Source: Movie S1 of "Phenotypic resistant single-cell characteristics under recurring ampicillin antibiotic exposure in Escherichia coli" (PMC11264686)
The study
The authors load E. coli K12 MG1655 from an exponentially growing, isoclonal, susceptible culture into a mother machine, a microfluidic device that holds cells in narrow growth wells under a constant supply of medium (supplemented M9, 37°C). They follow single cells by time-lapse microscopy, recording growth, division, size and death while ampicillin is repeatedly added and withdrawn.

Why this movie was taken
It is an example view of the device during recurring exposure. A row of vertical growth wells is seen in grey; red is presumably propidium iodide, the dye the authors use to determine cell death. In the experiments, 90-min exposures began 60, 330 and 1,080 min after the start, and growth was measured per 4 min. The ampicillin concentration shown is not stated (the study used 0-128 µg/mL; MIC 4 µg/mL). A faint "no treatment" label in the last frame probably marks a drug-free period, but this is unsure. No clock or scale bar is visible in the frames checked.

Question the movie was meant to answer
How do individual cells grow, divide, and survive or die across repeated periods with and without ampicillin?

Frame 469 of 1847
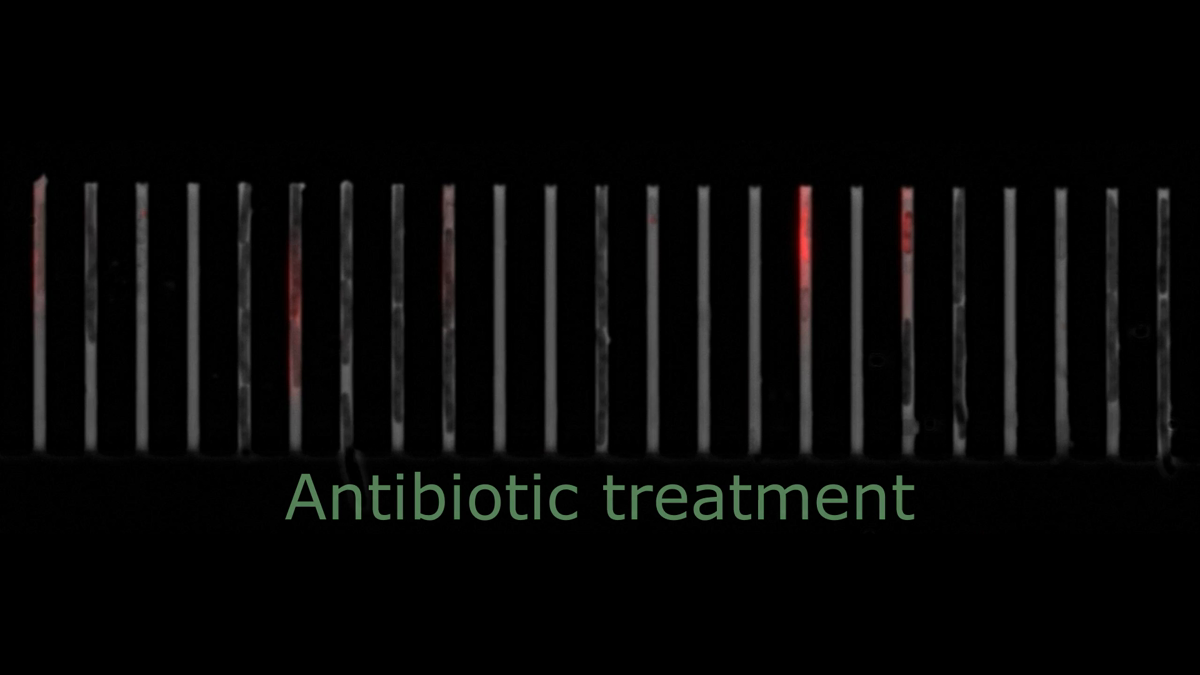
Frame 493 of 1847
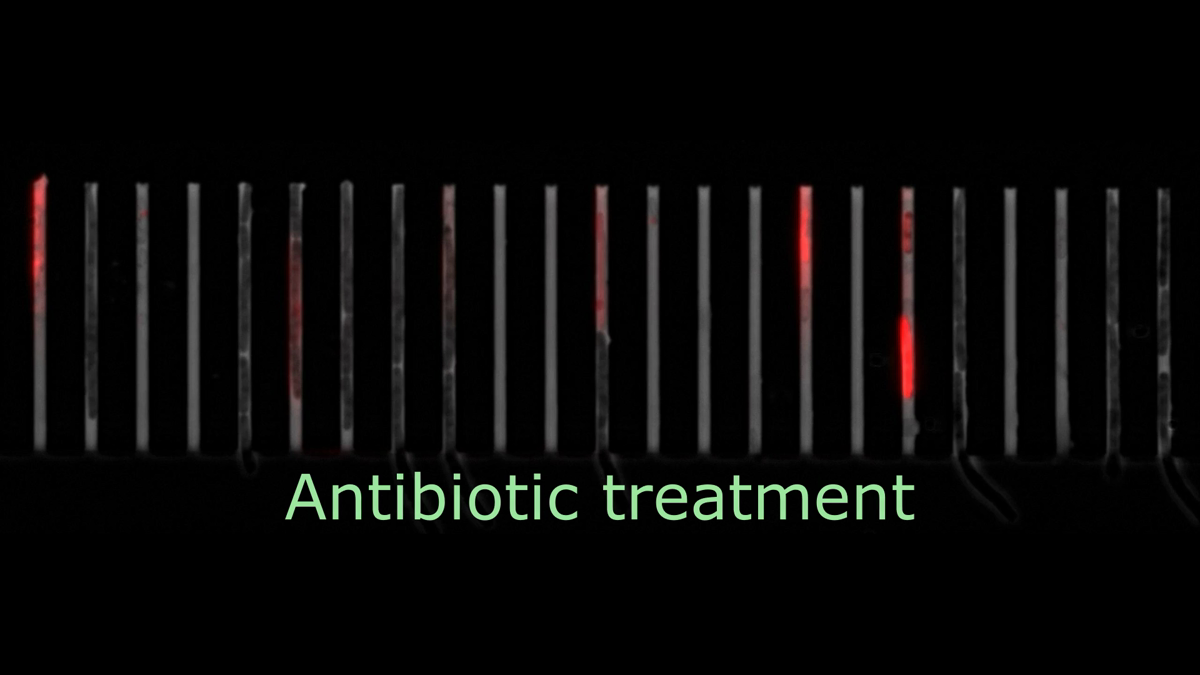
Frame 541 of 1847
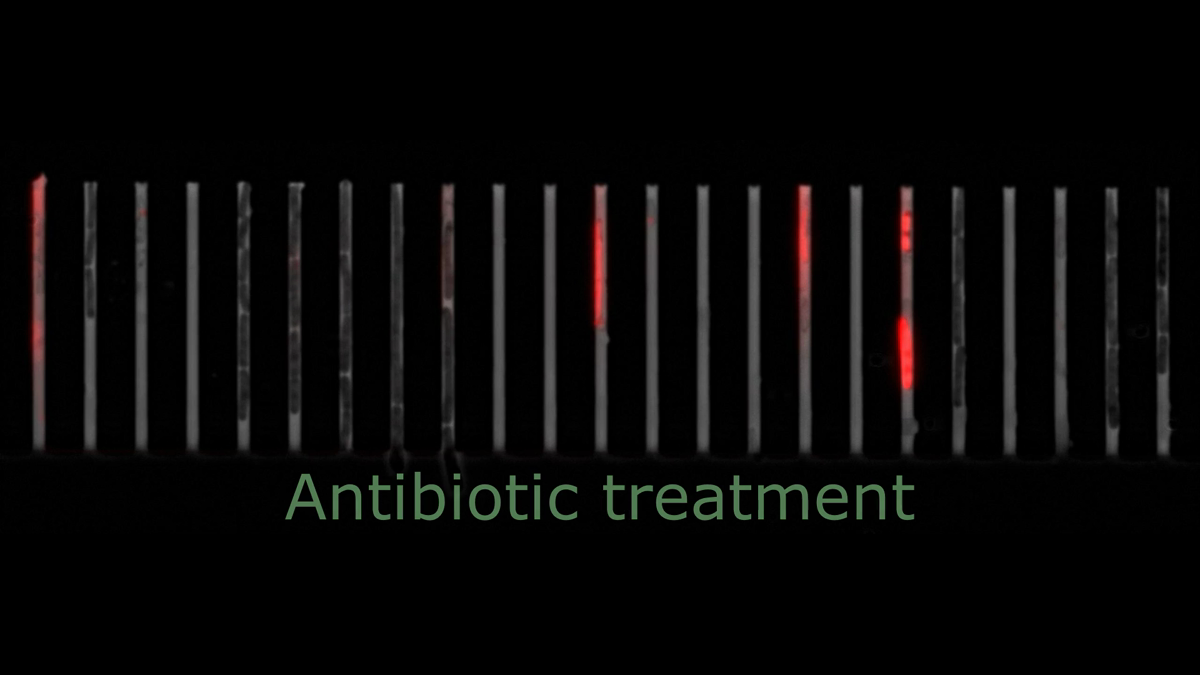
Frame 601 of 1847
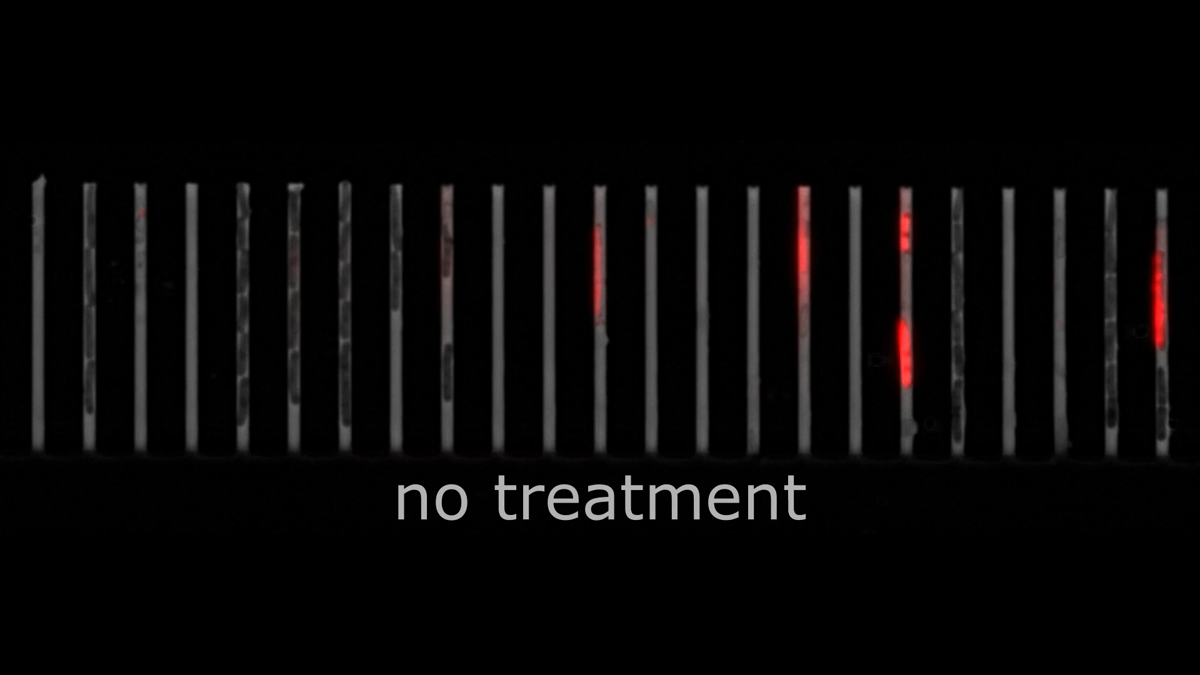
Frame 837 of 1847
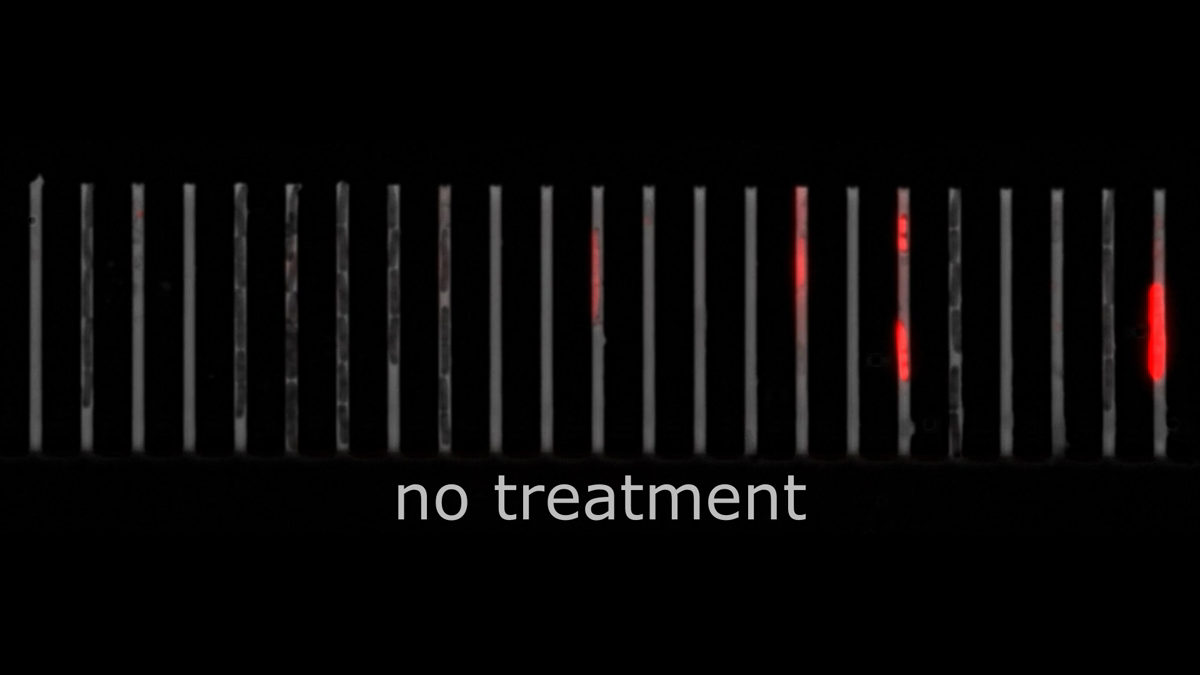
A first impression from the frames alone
Stalled, dense-looking rods die by filling with dye inside an intact outline, whereas growing files tend to burst into pale ghosts. Seen: the rod in well 18 stopped lengthening, looked dark at 469-475 and was intensely stained by 493. The closed-end rod in the last well barely grew while its neighbours divided, then filled with dye near 589-601, after the label ended. Growing files more often lost dark cytoplasm abruptly and stained weakly or late. Known: beta-lactam lysis normally depends on growth and turgor. Inference: growth state before failure may set the mode of death, with slow permeabilization of a condensed cell versus explosive wall rupture. Such rods could be mistaken for dormant survivors before they stain. The sample is very small, and dye supply also differed between the deaths.

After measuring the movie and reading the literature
Dye-filled death is not limited to stalled bacteria
Two dark bacteria did fill strongly with death dye, but of the seven scored deaths that happened while dye was visible, three of four growing cells and two of three stalled cells filled strongly, so this small movie does not show that growth state decides how a cell dies.

The reader proposed that stalled, dense rods die by filling with dye, whereas growing files burst into pale ghosts. The test this needs, many deaths under constant dye, cannot be run: there is one movie, I scored 13 deaths, and the dye signal changes. What follows describes those 13 only.

What is seen. The closed-end rod in the last well stayed at 87-96 px from frame 465 to 585 while cells below it divided. It showed a faint red spot from 549, lay lower in the well by 589, and filled strongly. It kept most of its dark contrast, 0.44 of empty-well brightness before and 0.52 by frame 645. That rod fits the reader's account, and it corrects my earlier statement that both rods turned pale. The rod in well 18 does not fit. It came from a dividing file and lengthened from 58 to 92 px, about 1.09-fold per 4 min, before a plateau of two images. It then paled from 0.27 to 0.63 in one image as it stained.

Counts. Seven deaths began while dye was visible. Five filled strongly: three of four growing cells (wells 1, 12, 18) and two of three static ones (wells 16, 23). The third static rod, in well 21, ended pale or gone without red. These numbers show no association and could not exclude one.

Why early deaths looked different. Five deaths came before any clear red. At frame 193 ghosts in wells 9, 13 and 21 reddened together, and one reached strong staining. So pale and unstained partly means too early for the dye signal. The reason for the missing signal is untested. Two results cut the other way: early ghosts kept less contrast than later deaths, which red leakage does not explain, and one in well 3 did not stain within ten images.

Darkening is no warning sign. Three of 13 deaths were preceded by unusual darkness, but files in wells 1, 3 and 23 had dark spells and lived on.

Source and literature. All seven figures were viewed. Fig 5b already shows growth-arrested cells dying about as often as fast growers. The nearest opened paper, PMC12864937, finds most non-growing cells killed by ampicillin. Neither sorts deaths by appearance in what I read. What remains is one rod that filled while still dark, which is too little to claim a separate death mode.

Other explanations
1. Growth state sets death mode (reader). For: wells 16 and 23 static, filled strongly; well 18 top growing, weak. Against: wells 1, 12 and 18 lower growing, filled strongly; well 21 static, no fill. 3 of 4 versus 2 of 3 is no evidence either way. About 0.1.

2. Real graded differences in how much cell content stays behind, not set by growth (small versus large breach). For: residual contrast 0.48-0.92; corpses keep red for very different times. Against: confounded with exposure number. About 0.4, compatible with the main explanation.

3. Flushing at medium switches. The authors add an air bubble at each switch; the well 3 file vanishes between 429 and 433 and the well 21 rod between 217 and 225, near label changes. If well 21 was flushed, static filling becomes 2 of 2, still with growing 3 of 4. About 0.4 for those two events; no bubble was seen.

4. Focus, tilt or sideways shift makes rods look dense. For: well 18 moved sideways as it darkened. Against: in well 23 lower cells in the same frames are lighter. About 0.25.

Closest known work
Nearest: PMC12864937 (opened, passages): single UPEC cells in microfluidics under ampicillin; 12/16 non-growing and 17/17 slow cells lysed or did not recover, some cells lysed after withdrawal. Same: arrested cells die, also late. Differs: strain, YFP loss instead of dye, no filled versus ghost comparison in passages read.

PMC11264686 (source, opened): arrested cells die; no death morphology.
PMC8372035 (opened, passages): beta-lactam bulging, swelling, explosive lysis.
PMC8055701 (opened, passages): phase-dark condensation then lysis with kanamycin and ciprofloxacin, in no ampicillin-treated cells.
PMC7082316 (opened, passages): filamentation and cephalexin lysis timing.
PMC5007472 (abstract only): perfused propidium iodide.

Left as new: only a description of one stalled rod (well 23) filling with dye while mostly dark.

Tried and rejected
My own claim that both named rods are ghosts: withdrawn for well 23 after following the moving rod. Darkening as a sign of coming death: tested on 16 wells and dropped, because dark spells also occur in files that live on. Automatic length tracking failed in touching cells; bright boundaries were used, some by eye. First vertical registration had a jump near 213, replaced in a check. Empty-well red as a dye clock was too weak. Well 1 top cell not scored (window at image edge). Late loss in well 6 near 861-885 inspected but not scored: no clear single rod, R-G only 3-5.

